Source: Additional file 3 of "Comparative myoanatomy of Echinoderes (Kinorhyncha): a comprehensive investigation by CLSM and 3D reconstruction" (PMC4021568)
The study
The authors map the muscles of five species of Echinoderes, a genus of tiny marine mud dragons, using phalloidin staining of fixed adults, confocal microscopy and 3D reconstruction, and consider what each muscle group might do.

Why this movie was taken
It shows a living, intact animal to set beside the fixed, stained ones. One E. spinifurca is filmed in brightfield, single panel, with no stain or marker; colours are those of the animal and the lighting. The body has a head (a retractable introvert bearing rings of spinoscalids, with a mouth cone), a short neck and a trunk of eleven segments. This species has five long middorsal spines and long lateral terminal spines at the rear; trunk length is about 270 µm. The gut includes mouth cone, pharynx and intestine. A pair of red spots at the anterior end are photoreceptors. No clock or scale bar is visible in the frames supplied; frame interval, playback speed and treatment are not stated.

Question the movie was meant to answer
How, if at all, do the head, trunk and gut of a live animal change position or shape over time, and does the animal travel?

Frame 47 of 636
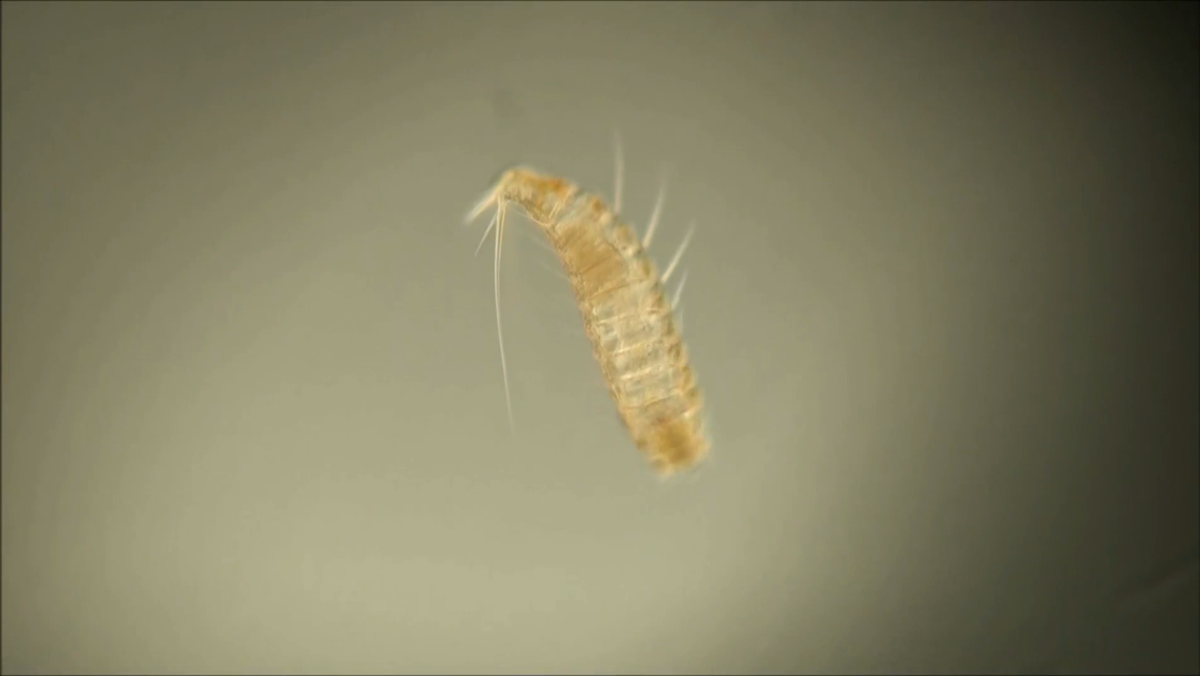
This mud dragon is a jointed cuticular tube worked by muscle from inside. Its trunk has eleven segments, with thinner, flexible cuticle between the stiff plates. In kinorhynchs generally, dorsoventral muscles are thought to raise the pressure of the body fluid, which pushes the introvert out; its stiff scalids then find resistance in the sediment (PMC5126839). Retractor muscles run back from the head into the trunk, and longitudinal muscles bend the trunk. The pharynx and intestine lie inside this same pressurised space, so head movements may shift them too. The film asks which of these actions an intact animal shows, and whether they carry it anywhere.

The animal has just drawn its head in. As the film fades in, it lies curled ventrally with its spinoscalids splayed; the curl then starts to open, the photoreceptor drops to the trunk's front edge and the spinoscalids close. The anterior end, opposite the long terminal spines, is now a blunt, dense stub, so this posture is a passing stage of a stroke. The rear trunk still curls ventrally, since the middorsal spines stand along the outer side of the curve, which suggests that ventral longitudinal muscles are still shortened there. The terminal spines hang from the bent tail. A darker tract in the mid-to-rear trunk is probably intestine with its contents.

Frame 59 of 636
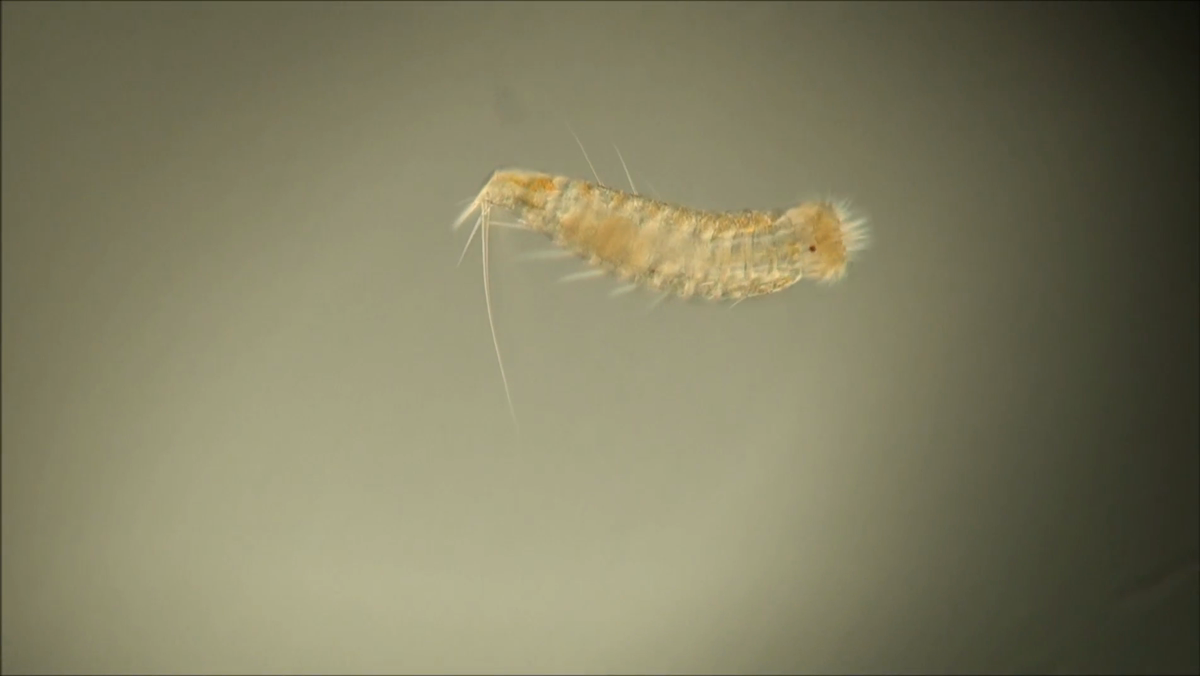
The mud dragon pushes its head out while its trunk unbends. A fringe of spinoscalids opens around the anterior end, and one photoreceptor, first clear just behind the dense head tissue, moves forward past the trunk's front edge into the exposed head. The photoreceptor therefore travels with the introvert as it unrolls. Body-fluid pressure probably drives this as the retractors relax, though no trunk squeezing can be measured here.

The tail and its long terminal spine barely move while the front swings through a wide arc, so the trunk is bending at its segment joints rather than the whole animal turning. The ventral curl opens and the front trunk becomes slightly concave on the side bearing the middorsal spines, suggesting that dorsal longitudinal muscles now shorten as ventral ones relax. Some slight rolling may contribute.

The intestine's dark tract keeps its place in the trunk. With the tail fixed, the animal reaches but has not travelled.

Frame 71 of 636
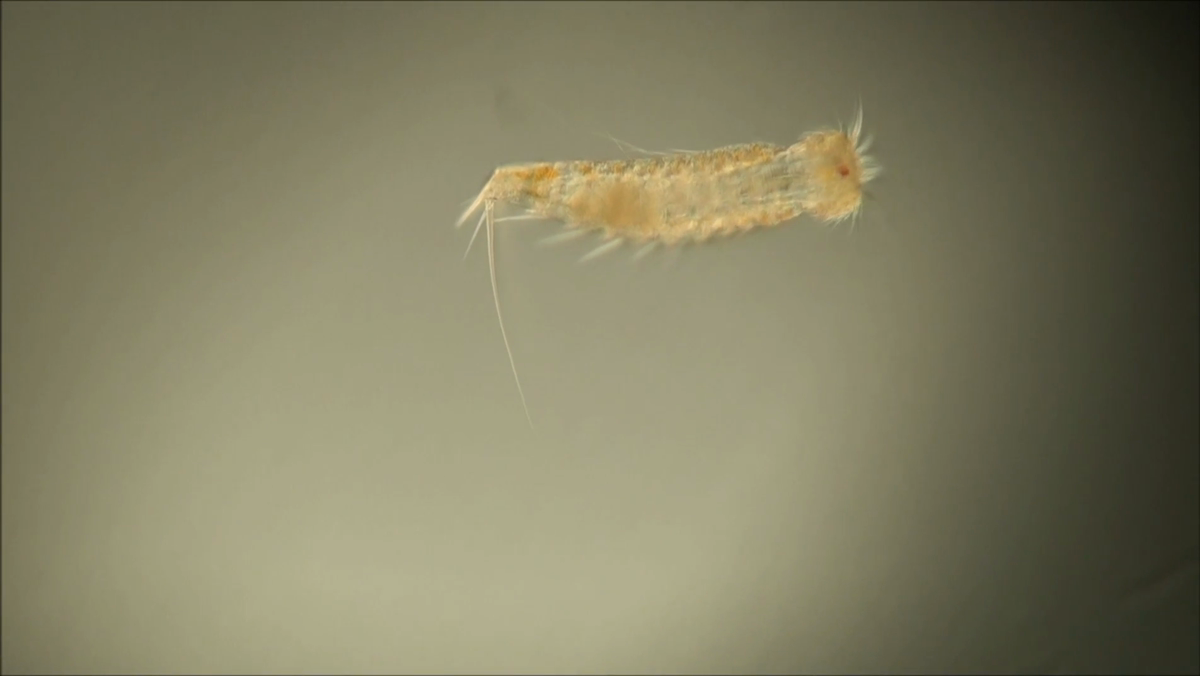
The mud dragon is pushing its introvert further out and bringing its spinoscalids into play. The photoreceptor moves from the rear of the exposed head to near its front, so tissue inside the head is probably still advancing as the introvert everts. Most of this shift comes early. Spinoscalids that formed a forward fringe now splay, with longer dorsal ones standing nearly upright. Behind a sediment grain this outward swing could grip; here they have nothing visible to pull on.

The head also continues its dorsal swing, slowing as it goes. The front trunk's dorsal concavity flattens into a nearly straight line while the hind-trunk joints open dorsally, so bending has probably shifted rearward as dorsal longitudinal muscles shorten there. A middorsal spine now lies almost flat along the back, partly from this rotation and perhaps slight roll.

The intestinal tract looks somewhat rounder, possibly compressed, but tilt could explain that. The tail stays put, so there is still no travel.

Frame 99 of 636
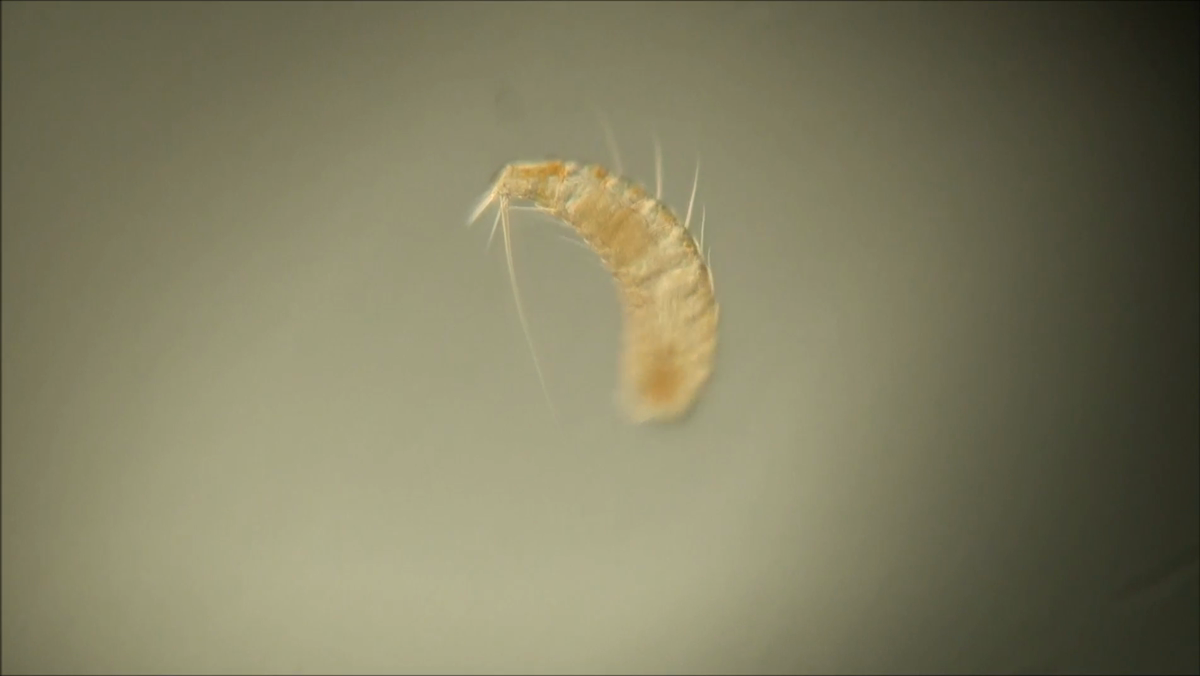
The mud dragon reverses its stroke in two steps: the trunk first swings back to straight with the head still out, and only then does the head go in as the trunk curls ventrally. After a last small dorsal movement the front trunk sinks slowly, while the photoreceptor keeps its place well forward in the splayed head, so dorsal longitudinal muscles probably relax before withdrawal begins. Once the trunk is straight, the photoreceptor slides back through the exposed head to its rear, and then to the trunk's front edge. Deep head tissue therefore retreats before the spinoscalids, which close into a narrower forward tuft and then disappear. Introvert retractors attached inside the head would produce this order. A dense mass in the front trunk is probably the withdrawn head, although that end is now out of focus.

The ventral curl proper develops together with withdrawal and is fastest at the end. The middorsal spines rise and fan out along the convex back, so ventral longitudinal muscles are probably shortening across many segments as dorsal ones relax. Cross-bands sharpen in the front trunk, perhaps segment borders drawn closer together or dorsoventral muscles.

The intestinal tract bends with its segments without clearly shifting along them. The tail stays in place, so this nearly complete out-and-back cycle has produced no travel.

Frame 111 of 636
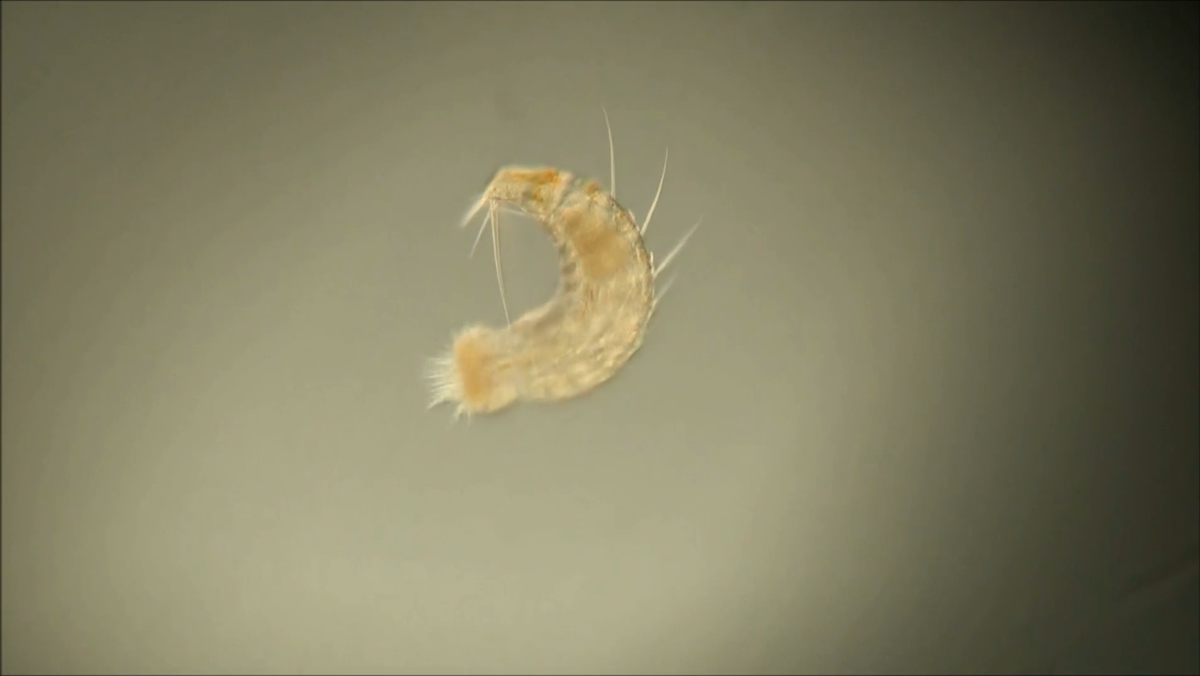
The mud dragon finishes its ventral curl and then pushes its head out again, two actions that follow one another. The front trunk swings quickly toward the tail while the head stays withdrawn, and the middorsal spines fan further along the convex back, consistent with ventral longitudinal muscles shortening. The bend then nearly stops and is held, and only now do spinoscalids emerge, first as a short tuft and then as a wider forward fringe around a broadening head with a narrower neck behind it.

The dense mass moves from inside the front trunk into this exposed head, supporting its identification as the withdrawn introvert. Last time eversion accompanied unbending; here it occurs in a tightly curled trunk, so head and trunk are probably controlled separately. Body-fluid pressure could still drive eversion, but no trunk flattening is measurable.

The intestinal tract stays with its hind segments, and the tail hardly moves: still no travel.

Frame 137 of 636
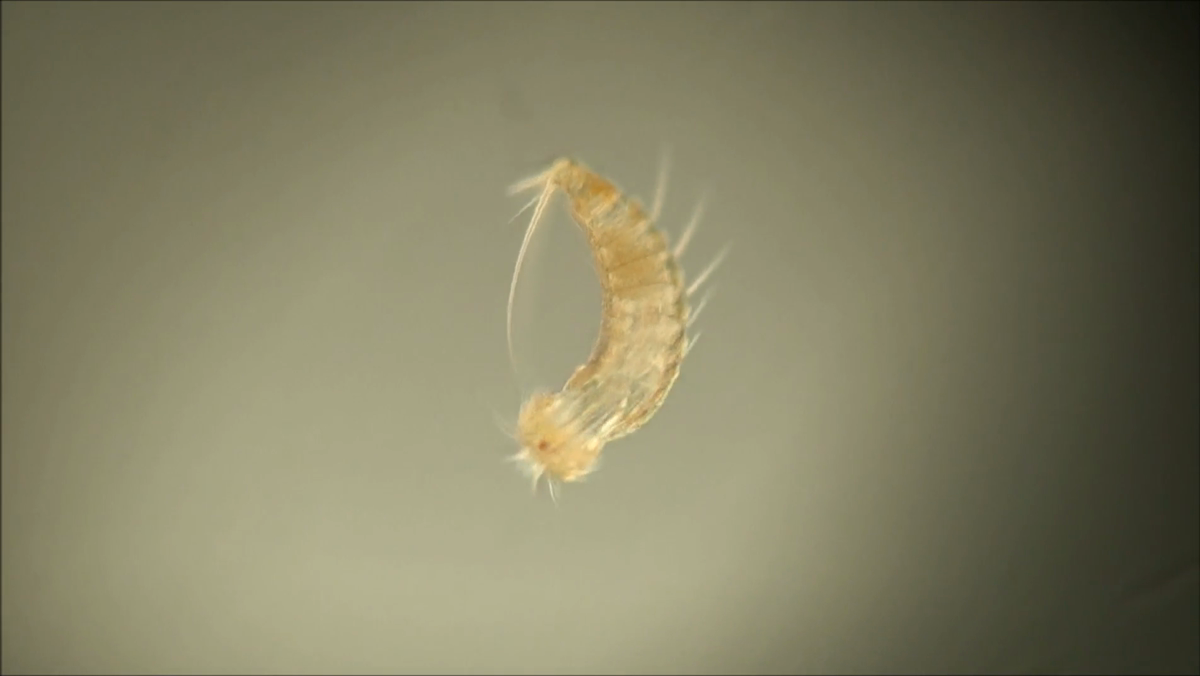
The mud dragon first completes head eversion while still curled, then opens its trunk with the head out. The spinoscalids spread and some swing outward and partly back. The photoreceptor comes into clear view in the exposed head and stays roughly mid-head as the trunk opens, so the introvert is probably being held out rather than cycling. Lengthwise streaks from the neck into the front trunk may be introvert retractors, though cuticular folds could look similar.

Unbending starts late and spreads through much of the trunk, probably as ventral longitudinal muscles relax and dorsal ones shorten. The hind trunk looks narrower and its segment borders clearer, but tilt or roll could explain this instead of squeezing. The intestinal tract keeps its place among its segments.

This time the tail moves too: it swings dorsally as the curve opens, and the mid-trunk shifts slightly the same way. The tail is therefore not anchored. This sideways displacement fits unbending or drift better than headward crawling.

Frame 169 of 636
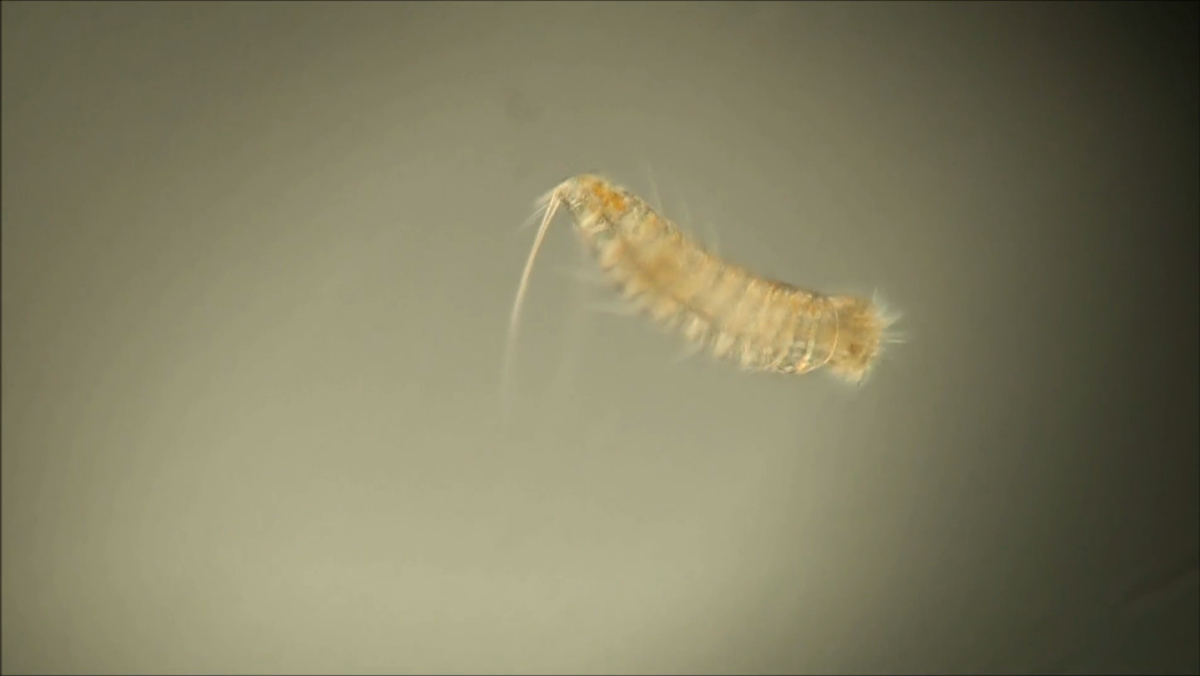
The mud dragon pulls its head in while its trunk is still unbending, then pushes it out again as the front end swings dorsally. The photoreceptor slides back to the trunk's front edge as the spinoscalids close into a forward tuft, leaving only a dense, blurred stub; later it re-emerges just ahead of that edge, moves forward, and the spinoscalids splay. The head was therefore held out only briefly. The last withdrawal came with ventral curling, while this one, like the one at the film's start, comes with unbending, so introvert retractors seem able to act with either trunk bend.

The dorsal swing is fastest just as the head begins to re-emerge, then slows. The trunk ends concave dorsally, with ventral segment edges standing out like teeth, consistent with dorsal longitudinal muscles shortening, though roll contributes. Cross-bands replace the lengthwise streaks in the front trunk during withdrawal, perhaps dorsoventral muscles or crowded segment borders, but focus also changes.

The intestinal tract stays in the hind trunk. The tail shifts only slightly, acting as a pivot, so this wide sweep is not travel.

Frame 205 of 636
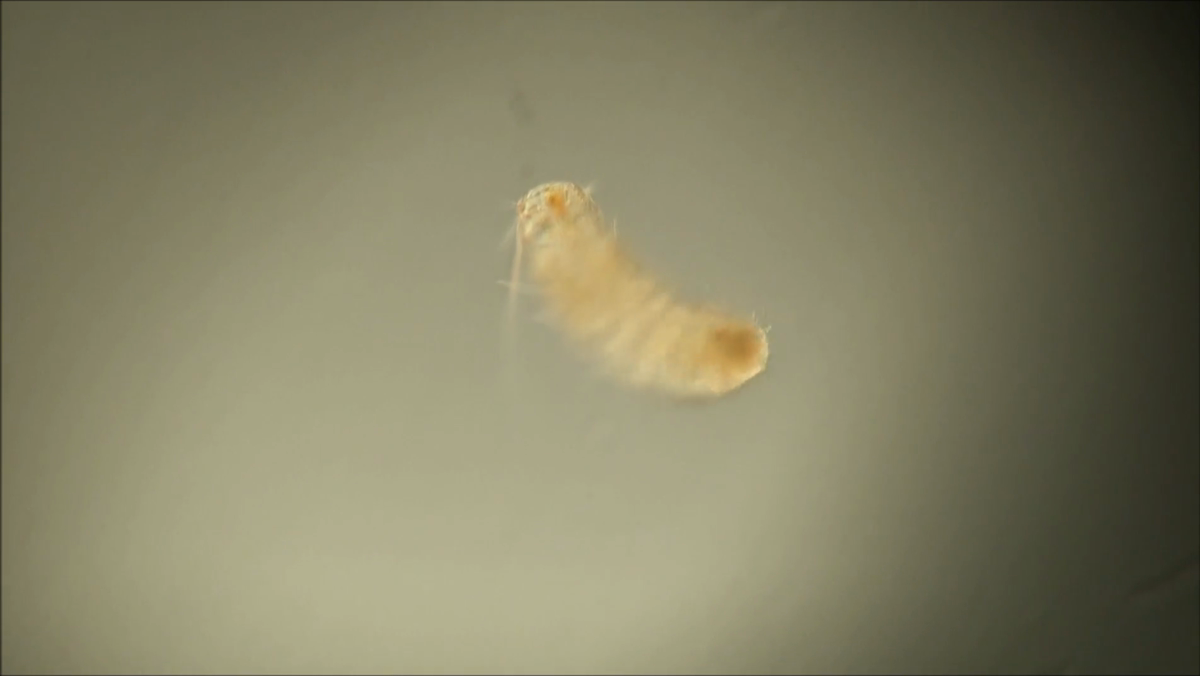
The mud dragon keeps its introvert out while the trunk straightens, then withdraws it late and quickly. Early on, the front trunk swings ventrally out of its dorsal concavity, probably as dorsal longitudinal muscles relax. The spinoscalids meanwhile flare outward from a broad head, their widest spread in this interval, and again meet no visible sediment to pull on.

The head remains out as the front trunk tilts out of the focal plane, until it vanishes and leaves a blunt end. The dense mass then visible inside the front trunk is probably the withdrawn introvert, pulled in by its retractors. The trunk bends again as this happens, but spines now show on both sides of the tail, so the animal has probably rolled and the muscles responsible are uncertain. Its shorter outline may reflect tilt rather than contraction.

The intestinal tract is too blurred to follow. The tail shifts slightly backward, so there is still no headward travel.

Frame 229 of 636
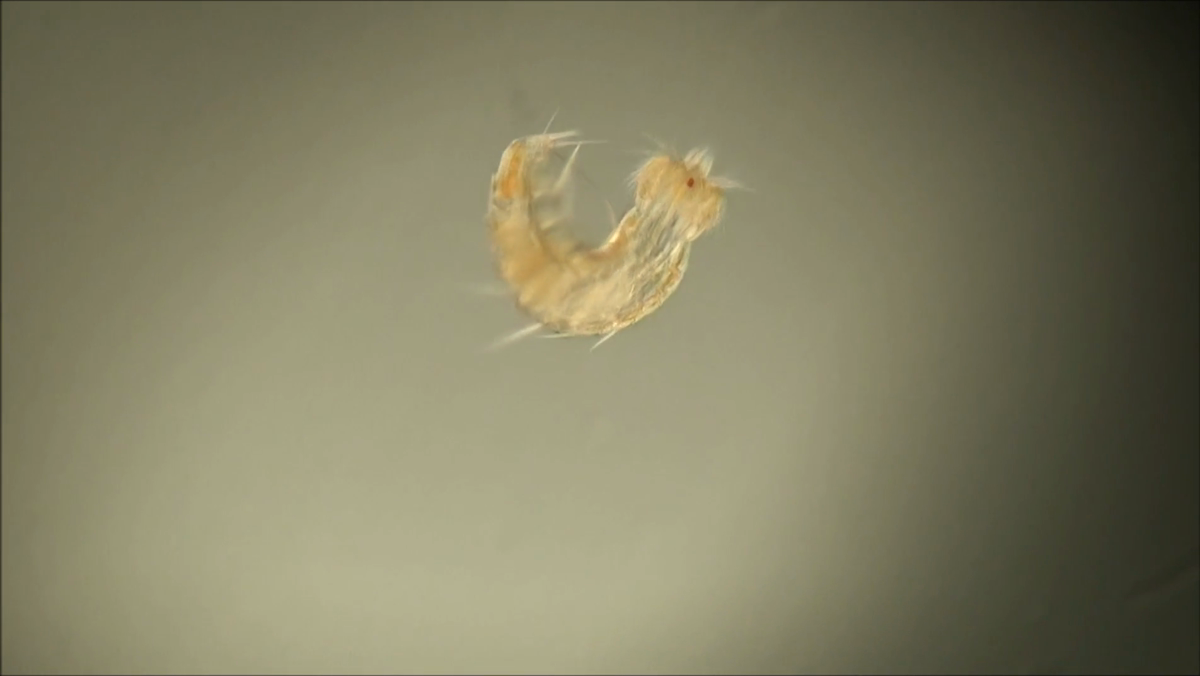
The mud dragon curls its front trunk tightly with the head withdrawn, then pushes the head out while still curled, repeating the earlier order. The curl comes quickly as the blunt front end swings through the focal plane. Middorsal spines then appear along the convex side, so the animal is again close to side view and the bend is ventral, probably made by ventral longitudinal muscles.

Eversion follows: spinoscalids emerge as a short forward tuft, lengthen into a fringe, then splay as the photoreceptor moves from the trunk's front edge deep into the exposed head. Lengthwise streaks from neck into front trunk reappear as the head leaves it, which fits retractors being drawn out, though sharper focus and folds could contribute. The curve opens only slightly at the end.

The intestinal tract near the tail looks longer, probably because the tail is less foreshortened. The whole body shifts toward its concave, ventral side, tail included, while the background stays nearly fixed; this is displacement, but not head-first crawling.

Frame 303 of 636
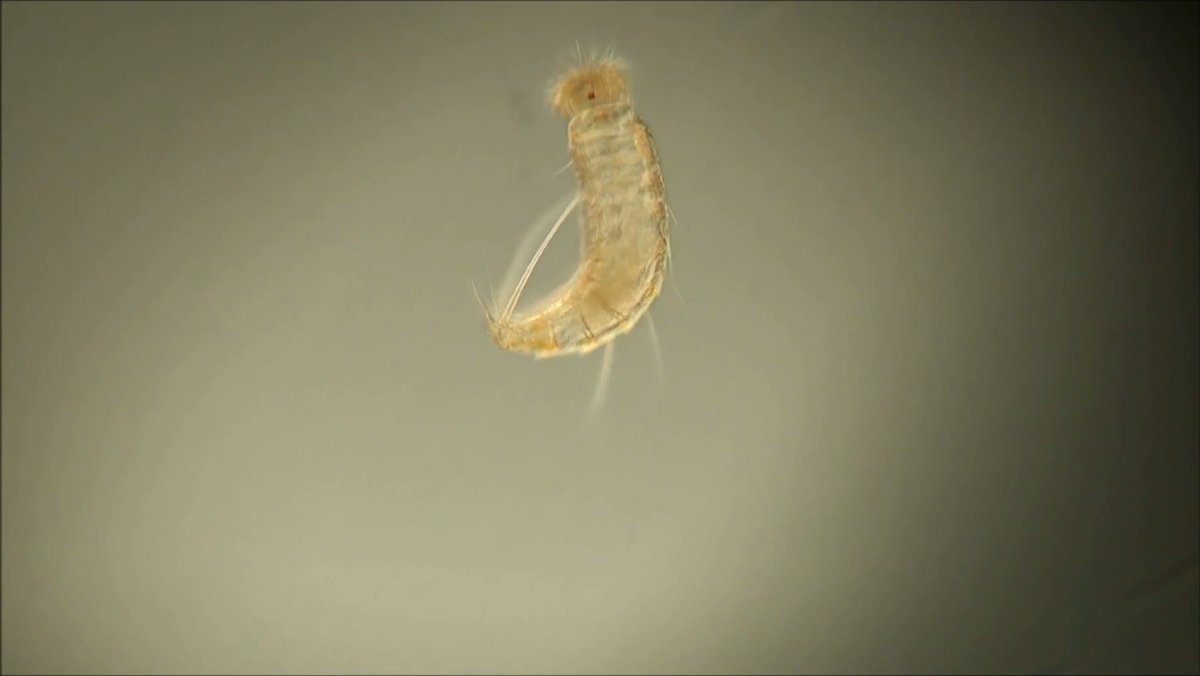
The mud dragon makes two partial head strokes while its ventral curl opens in stages, so introvert cycling does not need full withdrawal. Twice the photoreceptor slides back, first inside the front trunk and later only to about its front edge, while the spinoscalids close into a forward tuft that never disappears. Each time the head is then pushed out again. Between the two strokes the spinoscalids splay widely, with nothing visible to grip.

The curl first loosens as the head is drawn in. During the first re-eversion the front trunk flexes ventrally again by nearly half a right angle while the tail stays put, so ventral longitudinal muscles probably shorten in front. Only when the crown is splayed does the hind trunk open, swinging the tail away from the head by about four tenths of a trunk length, probably as ventral muscles relax and dorsal ones shorten behind. Front and hind trunk thus change at different times. The second stroke passes with little further bending. A terminal spine bows across the concave side, perhaps pressed against the trunk.

Lengthwise streaks persist during the first withdrawal and cross-bands appear with the head out, weakening my link between these patterns and head position.

The intestinal tract stays in its segments. The head end reaches farther by unbending, but the centre of the body ends within a tenth of a trunk length of where it began, so there is no clear travel.

